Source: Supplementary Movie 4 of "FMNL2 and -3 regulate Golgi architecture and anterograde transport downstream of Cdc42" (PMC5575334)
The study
FMNL2 and FMNL3 are formins, proteins that assemble actin filaments, and are known for their role at the protruding cell edge. The authors use cultured mammalian cells to examine where these proteins are found, how the small GTPase Cdc42 affects this, and what happens to organelles and membrane traffic when they are removed.

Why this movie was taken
It is part of the basic description of where tagged FMNL2 is found in living cells. A B16-F1 mouse melanoma cell, plated on laminin and transiently transfected with FMNL2 carrying EGFP at its C-terminus, was filmed while migrating. No Cdc42 construct or drug is mentioned for this movie. Left panel: FMNL2-EGFP fluorescence (greyscale, brighter means more tagged protein). Right panel: phase contrast of the same field. The clock shows minutes:seconds and runs from 00:00 to 10:05; 121 frames, so about 5 s apart. Scale bar 10 µm.

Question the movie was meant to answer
Where in the living cell is FMNL2-EGFP found, and how does its distribution change over time?

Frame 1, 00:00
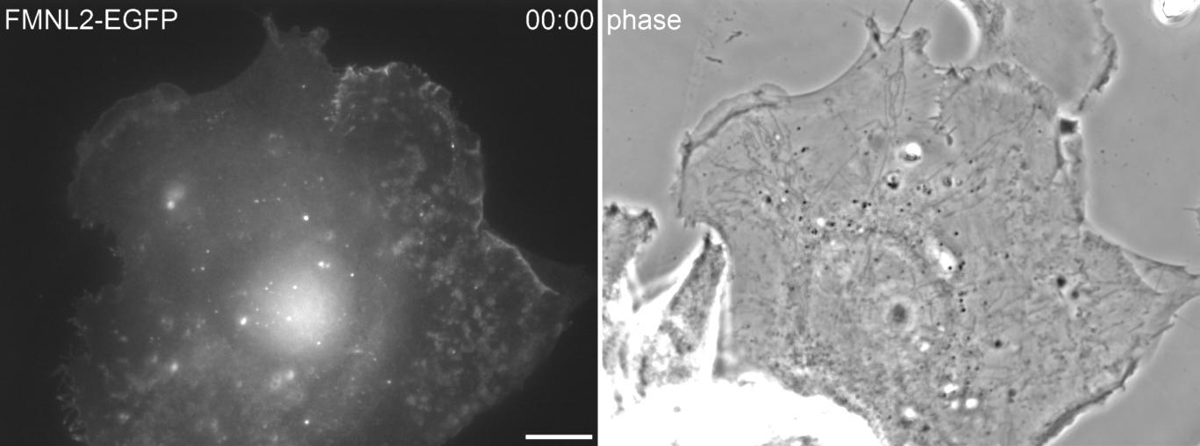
This melanoma cell crawls by pushing out lamellipodia, thin sheets in which actin filaments grow against the plasma membrane while the cell grips laminin through integrins. From other work, FMNL2 is held autoinhibited until Cdc42 binding helps open it, after which it elongates filaments at their barbed ends. Its N-terminus is myristoylated, and placing EGFP at the C-terminus leaves that membrane anchor free. The movie asks which membranes the formin occupies and how long it stays there.

At this moment FMNL2-EGFP is spread over several pools. It lines parts of the cell edge as a thin, broken rim, strongest along the right-hand margins, while other margins carry little, so recruitment is local. Behind that rim it forms irregular patches, perhaps on the ventral membrane. Deeper in, it marks small puncta and a few ring-like profiles, which suggest vesicles with the protein on their limiting membrane; their identity is unknown without a second marker. The broad glow coincides with the nucleus seen in phase, but probably includes soluble protein in the thickest part of the cell, so it does not prove nuclear enrichment. Phase contrast also shows threadlike mitochondria and dark granules. A single frame cannot tell which edges are advancing or which vesicles move.

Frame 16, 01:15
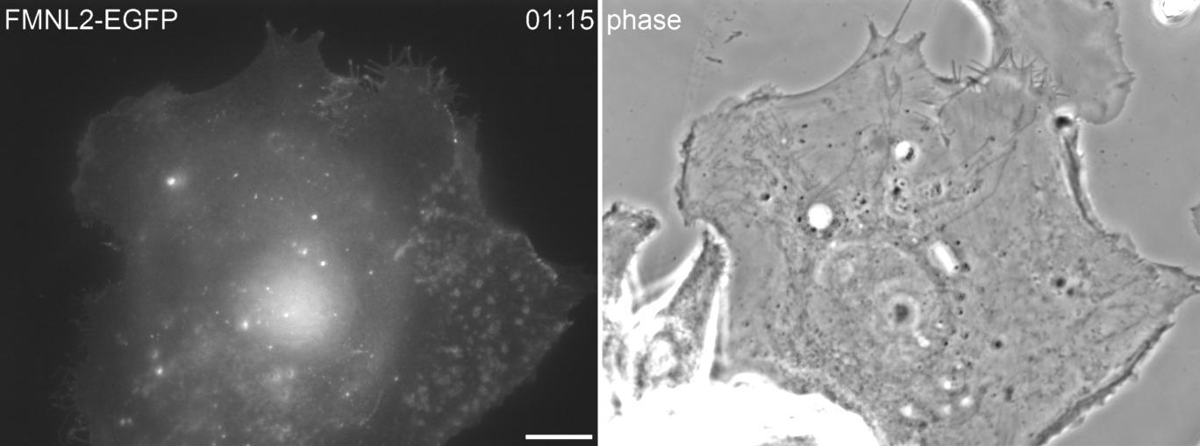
The cell pushes its right flank forward behind a FMNL2-EGFP rim, then begins to lose that rim where the edge folds. On the lower flank the rim forms the front of a thin sheet and advances about 2 µm in 70 s, as expected if the formin sits where filaments grow; in B16-F1 cells FMNL2 knockdown slows lamellipodia by about a quarter (PMC5364437). On the upper flank the rim is already gone by 00:30 to 00:40, as a thick fold develops there in phase. By about 01:10 rim loss has started on the lower flank, and only the part nearer the pointed corner stays bright at 01:15. Edge recruitment is therefore local and reversible within tens of seconds; local loss of Cdc42 activity is one possible cause.

The upper-right margin turns from a sheet into a fringe of FMNL2-positive spikes that phase shows as microspikes or filopodia. Membrane withdrawing between bundles, or new tip growth, could both produce this. Behind the edge, patches clear from the upper lobe, while a curved row of dots just inside the margin and several bright perinuclear puncta persist. A phase-bright body, possibly a vacuole, swells to about 3 µm beside the nucleus without a visible FMNL2 ring.

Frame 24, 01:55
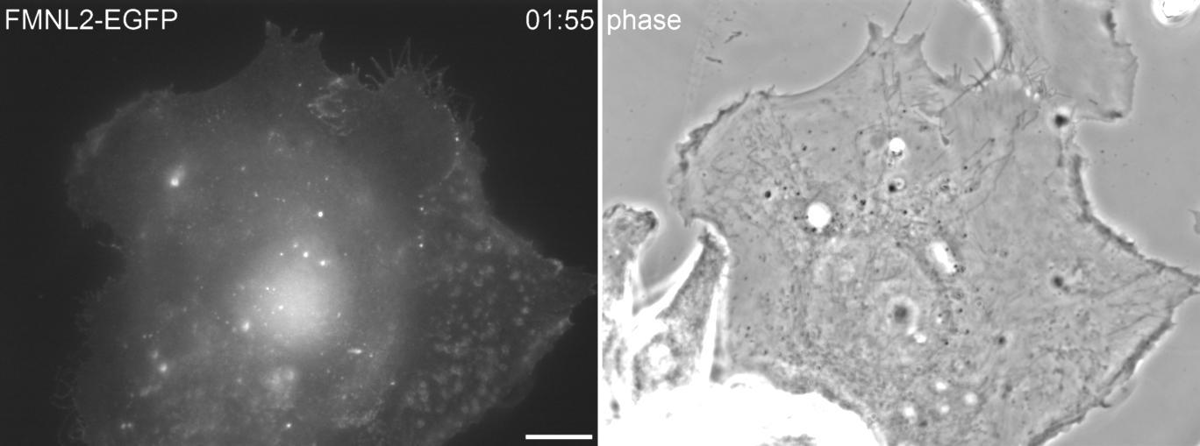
A wave of folding sweeps down the right flank toward the pointed corner and puts out what remains of the FMNL2-EGFP rim. In phase the tall fold on the upper flank flattens into a narrow band while the lower flank folds segment by segment. The bright rim shortens with it, its end running roughly 10 µm toward the corner between about 01:10 and 01:50, until only a spot near the corner is left. Rim loss thus tracks the place where the sheet stops protruding and lifts, rather than happening everywhere at once as bleaching would. The sheet probably lost its hold on laminin, though phase contrast cannot show adhesions, and a lifted edge also leaves the focal plane, which would weaken the signal. Whether Cdc42 activity falls there first is not reported.

The upper-right fringe carries longer, more distinct FMNL2-positive spikes. Because they reach further outward, tip growth probably contributes, alongside membrane withdrawal between bundles. The ventral-looking patches thin out beneath the right flank but persist lower down, so this pool also turns over locally. The upper-left margin ruffles too, with a faint FMNL2 increase that could partly reflect added thickness. Perinuclear puncta mostly persist, and the phase-bright body beside the nucleus has stopped swelling.

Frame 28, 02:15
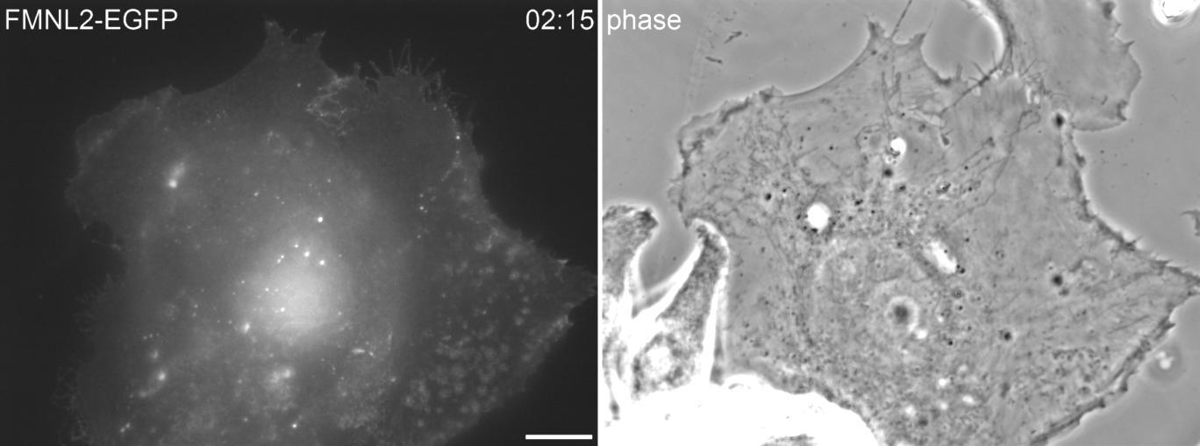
The right flank is settling from a ruffle into a low, ragged margin. Its dark fold narrows and breaks up over about 20 s, and short spikes emerge, first on the lower flank and then toward the pointed corner. The margin itself hardly advances, so the cell is probably reorganising edge actin without gaining ground. The last bright rim remnant near the corner goes out, and FMNL2-EGFP only faintly traces the thinner edge and some projections. This could be weak re-recruitment, but it is far below the initial rim, and patches lying near the edge contribute. Bundles left behind as the fold collapses could look the same as newly growing ones.

The ventral-looking pool under this flank clears further: an elongated FMNL2 streak close to the nuclear haze, bright until about 01:35, has vanished by 02:15. The lower-right patches stay, so turnover of this pool depends on place. The upper-right spikes and most perinuclear puncta persist as well.

The neighbouring cell above extends its lower edge by roughly a micrometre while ruffling at its corner. It shows no detectable EGFP, so it is probably untransfected and says nothing about endogenous FMNL2.

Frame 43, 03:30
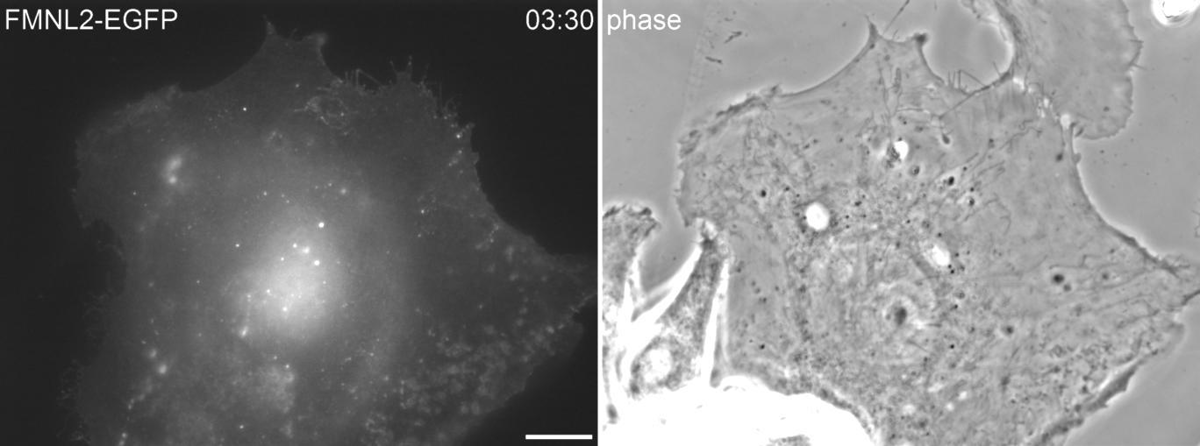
The cell tries a new lamellipodium on its lower-right flank, next to the pointed corner, and FMNL2-EGFP marks it. From about 02:55 a thin sheet pushes out a micrometre or two beyond the folded margin, and by 03:00 to 03:25 a fine FMNL2 line outlines its advancing edge. At 03:30 the line is fading and the sheet's outer edge blurs, as if it is starting to lift. The formin can thus be recruited again within seconds, but only where the edge protrudes. The concave right flank opposite smooths as its spikes disappear; it moves less than half a micrometre and gains no rim. The upper-right spikes shorten, and the lower-right patches become less distinct.

Near the nucleus, a FMNL2-positive compartment may be extending a membrane tubule. A thin line joins the elongated body at the nucleus's lower-left border to a nearby spot at 02:40, is interrupted around 02:50 to 03:00, then reaches about 5 µm from 03:05 and reorients. By 03:30 it looks beaded, so a row of small carriers is as likely as a tubule. Motors on microtubules may pull it; whether FMNL2 builds actin there or only rides on the membrane is unknown. The ring-like profiles below the nucleus lose their outlines, through remodelling or a focus change. The large phase-bright body beside the nucleus keeps its size.

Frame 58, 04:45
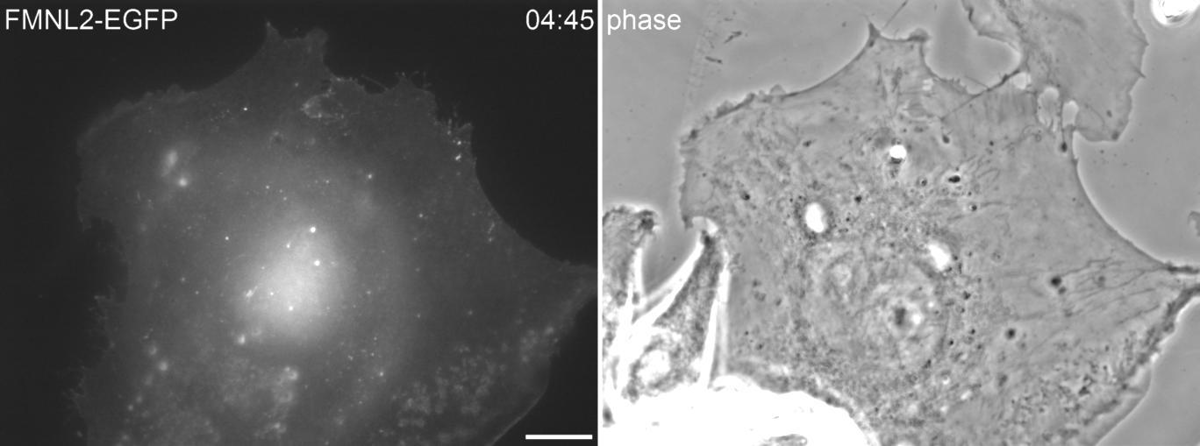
The cell rebuilds a lamellipodium on its lower-right flank and FMNL2-EGFP returns to its front. The earlier sheet near the corner lifts and is swept back by about 03:40. Further from the corner a new thin sheet then advances about 3 µm beyond the ruffled margin by 04:45. From about 04:25 a thin, continuous FMNL2 line brightens along its leading edge, though still well below the initial rim. Re-recruitment again goes with protrusion; the neighbouring ruffled stretch nearer the corner gains no sharp rim. The concave flank on the other side draws in by up to about a micrometre, while threadlike structures behind it straighten toward the corner, probably because the corner stays anchored under actomyosin tension.

A FMNL2-positive body detaches from the cluster below the nucleus and between about 03:55 and 04:25 travels roughly 4 µm to the elongated body at the nucleus's lower-left border, where it stops. This directed run followed by arrest suits a motor-driven vesicle that docks; fusion is not shown. The earlier thin link is gone, but a short FMNL2 rod remains where its far end was. Two bodies at the upper left merge optically, then separate, and several perinuclear puncta dim.

The upper-right spikes largely disappear. The bright dots left just inside that margin include one present since 00:00, so they are a long-lived pool. The lower-right patches persist over a coarsely textured zone in phase; ventral membrane folds or adhesion-associated structures are possible.

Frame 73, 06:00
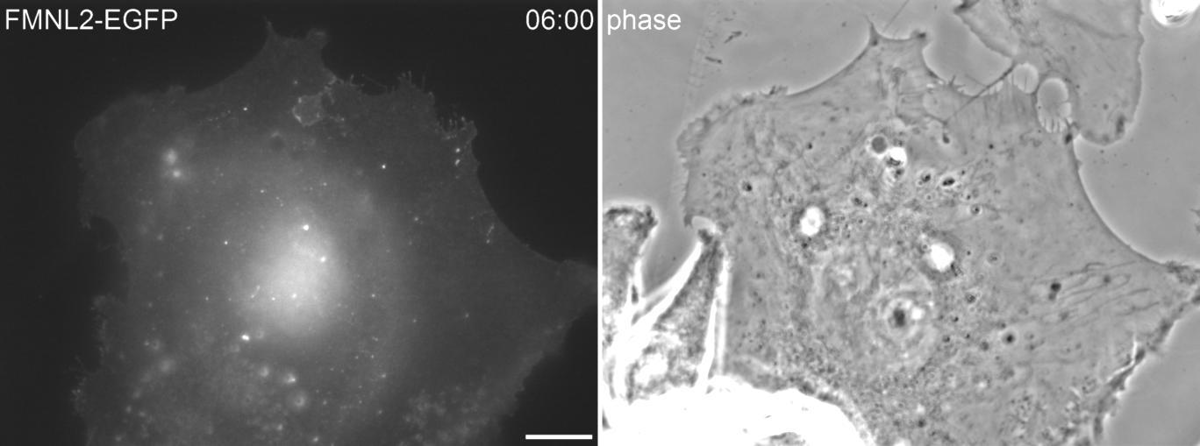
Several FMNL2-bearing bodies make sudden moves, as expected of vesicles that switch between pausing and running on a cytoskeletal track. A punctum over the lower nucleus stays within about half a micrometre until 05:50, then jumps roughly 2 µm within 10 s and stops again. Another, well to the left of the nucleus, runs about 6 µm farther from it between 05:25 and 06:00, near 0.2 µm/s. Below the nucleus one body moves about 2.5 µm away from its partners in the last 15 s, so that cluster truly separates. The nucleus does not shift, which rules out stage drift. The two brightest perinuclear puncta hardly move.

On the lower-right flank the new lamellipodium fails. Its FMNL2 rim is brightest around 04:55, fades by about 05:15, and by 05:35 the sheet has lifted into a sharp fold and been drawn back by 2 to 3 µm. Loss of the formin and loss of protrusion go together, although a lifting edge also leaves the focal plane. The patches behind it fade, through membrane remodelling or a focus change.

Under the upper margin, an FMNL2-positive loop about 4 µm wide persists and becomes rounder; a dorsal ruffle, a macropinocytic cup or a patch of contact with the neighbour could explain it. Beside another phase-bright body above the nucleus, a phase-dark vacuole becomes distinct and excludes the EGFP haze without an FMNL2 ring, so the formin does not coat every compartment.

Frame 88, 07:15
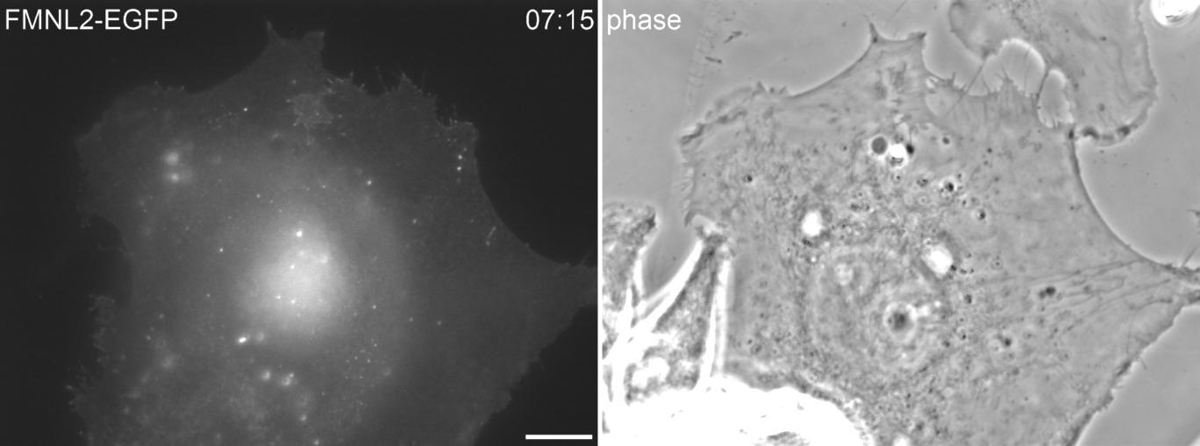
The FMNL2-positive loop under the upper margin is dismantling into an irregular membrane domain. Its rim becomes angular and spiky from about 06:25, and by 07:15 it is a dim mesh of short strands and dots. It neither shrinks nor pinches off, which weakens the macropinocytic-cup idea and favours folds of ventral membrane or of cell contact. Above the adjacent margin, the neighbour pulls back its edge and the clear gap between the cells widens, while spikes remain on the FMNL2-expressing cell; changing contact could contribute to remodelling.

The lower-right flank stops folding and draws in slightly toward the taut corner, leaving fine projections that resemble retraction fibres. FMNL2-EGFP builds no rim on this withdrawing edge, as expected if its recruitment goes with protrusion, and the patches behind it are almost gone.

Below the nucleus, the bodies keep their separate positions but lose their bright rims and look like simple blobs. Fine puncta to the lower right of the nucleus become fewer rather than more numerous, so nothing indicates new vesicle formation; a slow loss of focus probably contributes. The brightest perinuclear puncta and the pair of dots just inside the upper-right margin hold their places.

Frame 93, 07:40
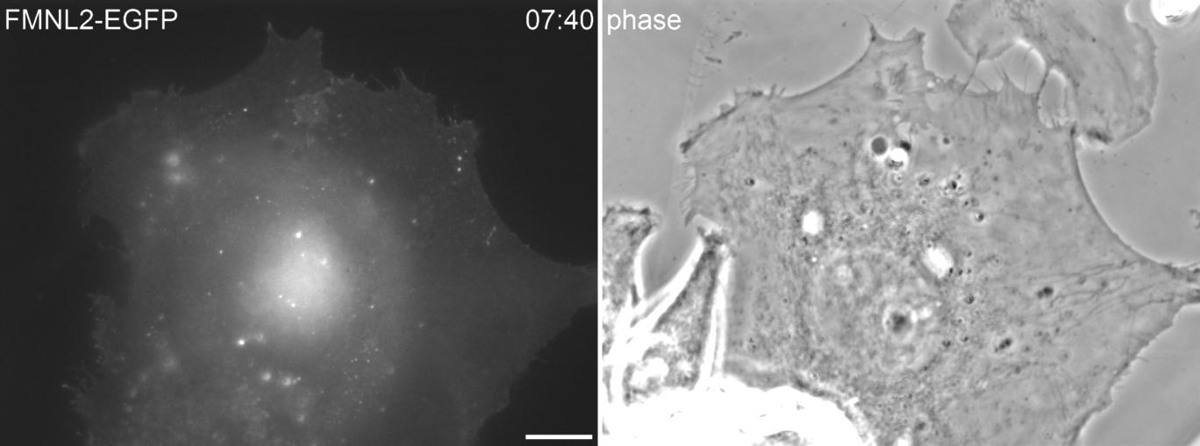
The cell is in a quiet phase: over these 25 s it neither advances nor visibly rebuilds a lamellipodium, and FMNL2-EGFP forms no new continuous rim. The concave right flank and its taut corner hold their shape, suggesting that adhesion and contractile tension are roughly balanced. Two bright FMNL2 dots remain a few micrometres inside the upper-right margin. One has stayed near this place since 00:00, so it is not a remnant of the broad rim but a separate, long-lived site, perhaps a vesicle or a contact with the neighbour; its role in actin assembly is unknown.

The FMNL2 mesh under the upper margin becomes a little smoother and more compact but stays in place, which still fits a membrane fold or contact site better than an internalising cup.

The brightest perinuclear puncta also stay put, supporting slow turnover of this pool. Many fainter puncta below and to the right of the nucleus are poorly defined, while granules in phase change their ringed appearance, so focus limits what can be said about the smallest vesicles here.

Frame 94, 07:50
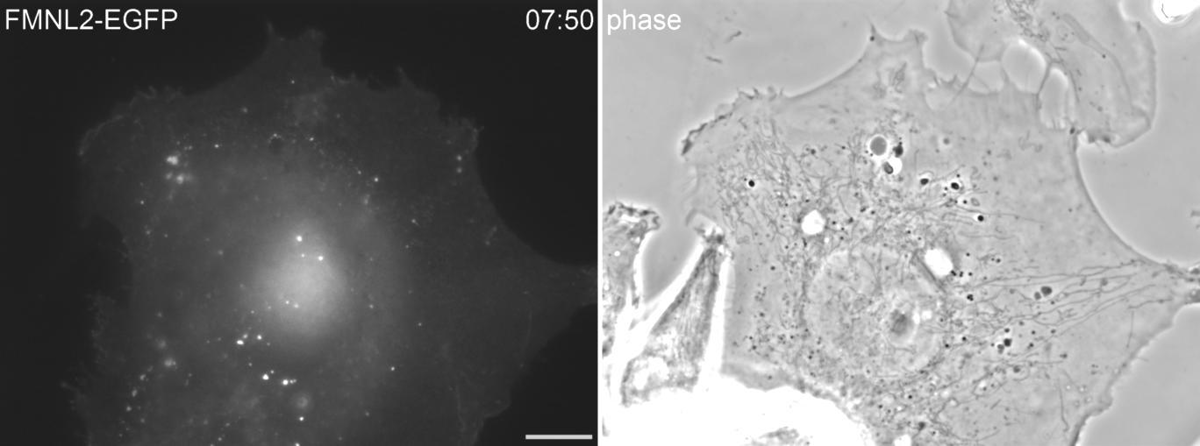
The cell itself changes little in these 10 s: its concave flank, taut corner and upper spikes keep their outline. What changes is the depth of view, since mitochondria, nuclear border and granules all sharpen together in phase. Bodies below the nucleus and at the upper left, blurred at 07:40, become compact bright puncta, and several neighbours become distinct. They therefore probably lie at the level of the mitochondria, as expected for cytoplasmic vesicles, and their earlier rimmed or blurred look was at least partly defocus. The fine dots to the lower right of the nucleus vanish together, which suggests that they lie in another plane, perhaps ventral, rather than sudden FMNL2 release.

EGFP over the whole cell also drops by about a quarter in this one step, while phase becomes brighter, so illumination, exposure or display probably changed. The mesh under the upper margin dims only slightly more than this general loss, so its fading says little about its depth or about the formin leaving it. Brightness before and after this point should not be compared as protein amount. Long mitochondria now visibly run toward the taut corner, probably along microtubules, explaining the threads seen there earlier.

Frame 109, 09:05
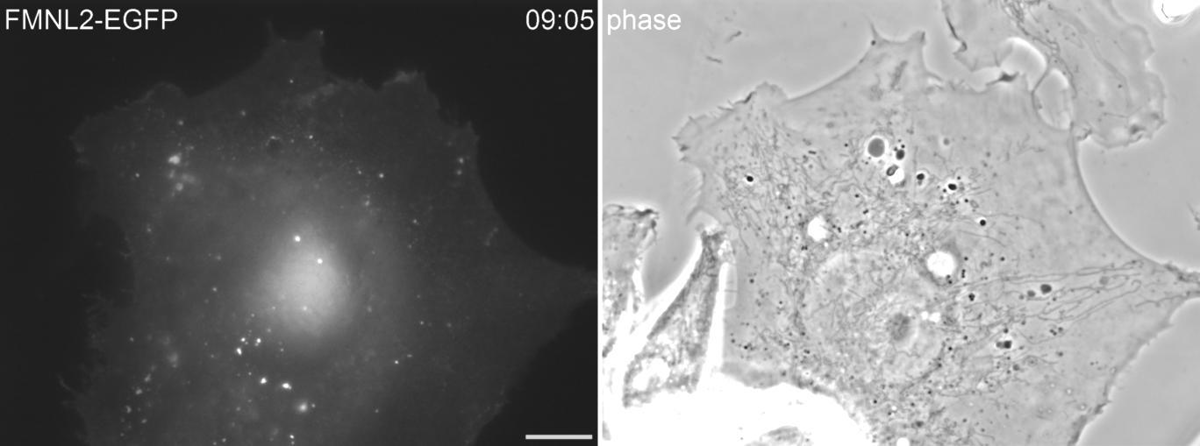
The cell restarts modest protrusion at its upper corners while its right side stays anchored and still. At the upper-left corner, the dark, folded edge flattens by about 08:15, and the thin sheet left behind spreads outward by roughly a micrometre. It probably regains contact with the laminin instead of folding back. FMNL2-EGFP lines this edge only weakly.

At the upper-right margin, next to the neighbour, the spiky edge fills into a rounded lobe, and FMNL2 along it becomes brighter from about 08:40. This is limited re-recruitment to a small protruding site, although local folding or cell overlap could add to the signal. Local Cdc42 activation, perhaps triggered by contact, is a guess. The neighbour also flattens its ruffle and spreads.

The brightest perinuclear puncta barely shift over 75 s, confirming a long-lived vesicular pool. Small satellites beside one body below the nucleus draw in and are no longer separate by about 08:25, which fits docking or fusion, though loss of focus could look the same.

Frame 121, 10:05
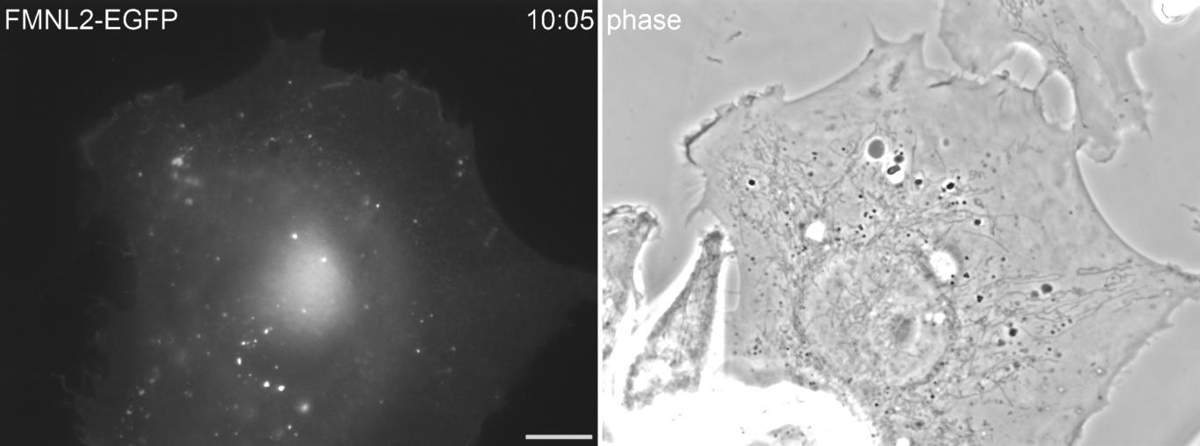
The cell is moving FMNL2-bearing vesicles near the nucleus while its renewed protrusion gives way to ruffling. Below the nucleus, a cluster spreads out between about 09:25 and 09:55: one body shifts roughly 1.5 µm toward the nucleus and another a similar distance away. A ring-like body at the upper left had already jumped about 2.5 µm within roughly 10 s. Opposite directions and pauses suggest motors on microtubules, though actin could contribute. The two puncta over the upper nucleus stay put, so long-lived puncta include both parked and mobile bodies.

At the upper-left corner, the edge first smooths into a thin sheet, then folds upward from about 09:45, probably because adhesion fails to hold it. FMNL2-EGFP traces it faintly, but added thickness could explain that. Beside the neighbour, the bright lobe thins into short streaks by 10:05, so that edge enrichment was brief. Over ten minutes, vesicular FMNL2 has persisted far longer than the edge rim.

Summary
Formins such as FMNL2 elongate actin filaments at membranes; Cdc42 is known from other work to recruit and help activate FMNL2 (PMC4432619). This melanoma cell begins with FMNL2-EGFP along the upper-right and right margins, in patches behind them and on internal puncta (00:00). The right flank advances about 2 µm behind its rim. The rim is then lost, first on the upper flank by about 00:40 and then, between 01:10 and 01:50, in a wave that runs toward the pointed corner together with folding of the edge. Meanwhile the upper-right sheet becomes a fringe of FMNL2-positive spikes, which later dwindle. On the lower-right flank two thin sheets protrude with a fine FMNL2 rim, near 03:00 to 03:25 and again from 04:25 to about 05:05, and each rim disappears as the sheet lifts and folds. The concave right flank draws in only slightly, leaving a taut, probably anchored corner, and the patches become faint by 07:15. Modest protrusion returns at the upper corners (07:50 to 09:05), with brief FMNL2 enrichment beside the neighbour, but the upper-left edge folds again by 10:05. Internal puncta persist throughout, some nearly stationary and others moving in runs of 2 to 6 µm.

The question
FMNL2-EGFP occupies protruding parts of the cell edge, spikes, patches or folds near the surface, and vesicle-like puncta, some of them mobile, above a diffuse haze. Edge enrichment is local, lasts tens of seconds, and goes with protrusion: it is lost where the edge folds or withdraws and returns on new sheets, so uniform bleaching cannot explain its loss. A lifting edge also leaves the focal plane, so the exact order of formin loss and folding is uncertain. The movie reports nothing about Cdc42; in the authors' movie of a fibroblast with constitutively active Cdc42, FMNL2 stays on folding ruffles, so folding alone need not release it. Internal bodies show pauses and runs near 03:55 to 04:25, 05:25 to 06:00 and after 09:15, which fits vesicles on cytoskeletal tracks. The movie answers the question clearly for these broad locations and partly for dynamics. Focus and overall brightness change between 07:40 and 07:50, compartment identities are unmarked, and this is one overexpressing cell.

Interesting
First, an FMNL2-positive loop or mesh beneath the upper margin is visible at 02:15, rounded at 06:00 and irregular at 07:40. It could be a cell-contact site or a ventral membrane fold. I am confident that it persists, unsure what it is; TIRF with membrane, actin and cadherin markers would help.

Second, a line about 5 µm long links a perinuclear FMNL2-positive body to other spots between about 02:40 and 03:30, with a break near 02:55, and a vesicle later travels about 4 µm to the same body. The line could be a tubule or a row of carriers, and the arrival could be docking or fusion. I am confident of the movement but not of the tubule; confocal imaging with Rab and microtubule markers, then nocodazole or acute FMNL2 loss, could test both.

Third, large phase-bright and phase-dark vacuoles show no FMNL2 ring, while smaller bodies are labelled. This suggests compartment selectivity, with moderate confidence because faint rings may be missed. Dextran loading, endosomal markers and z-stacks would test whether FMNL2 joins only at particular stages.

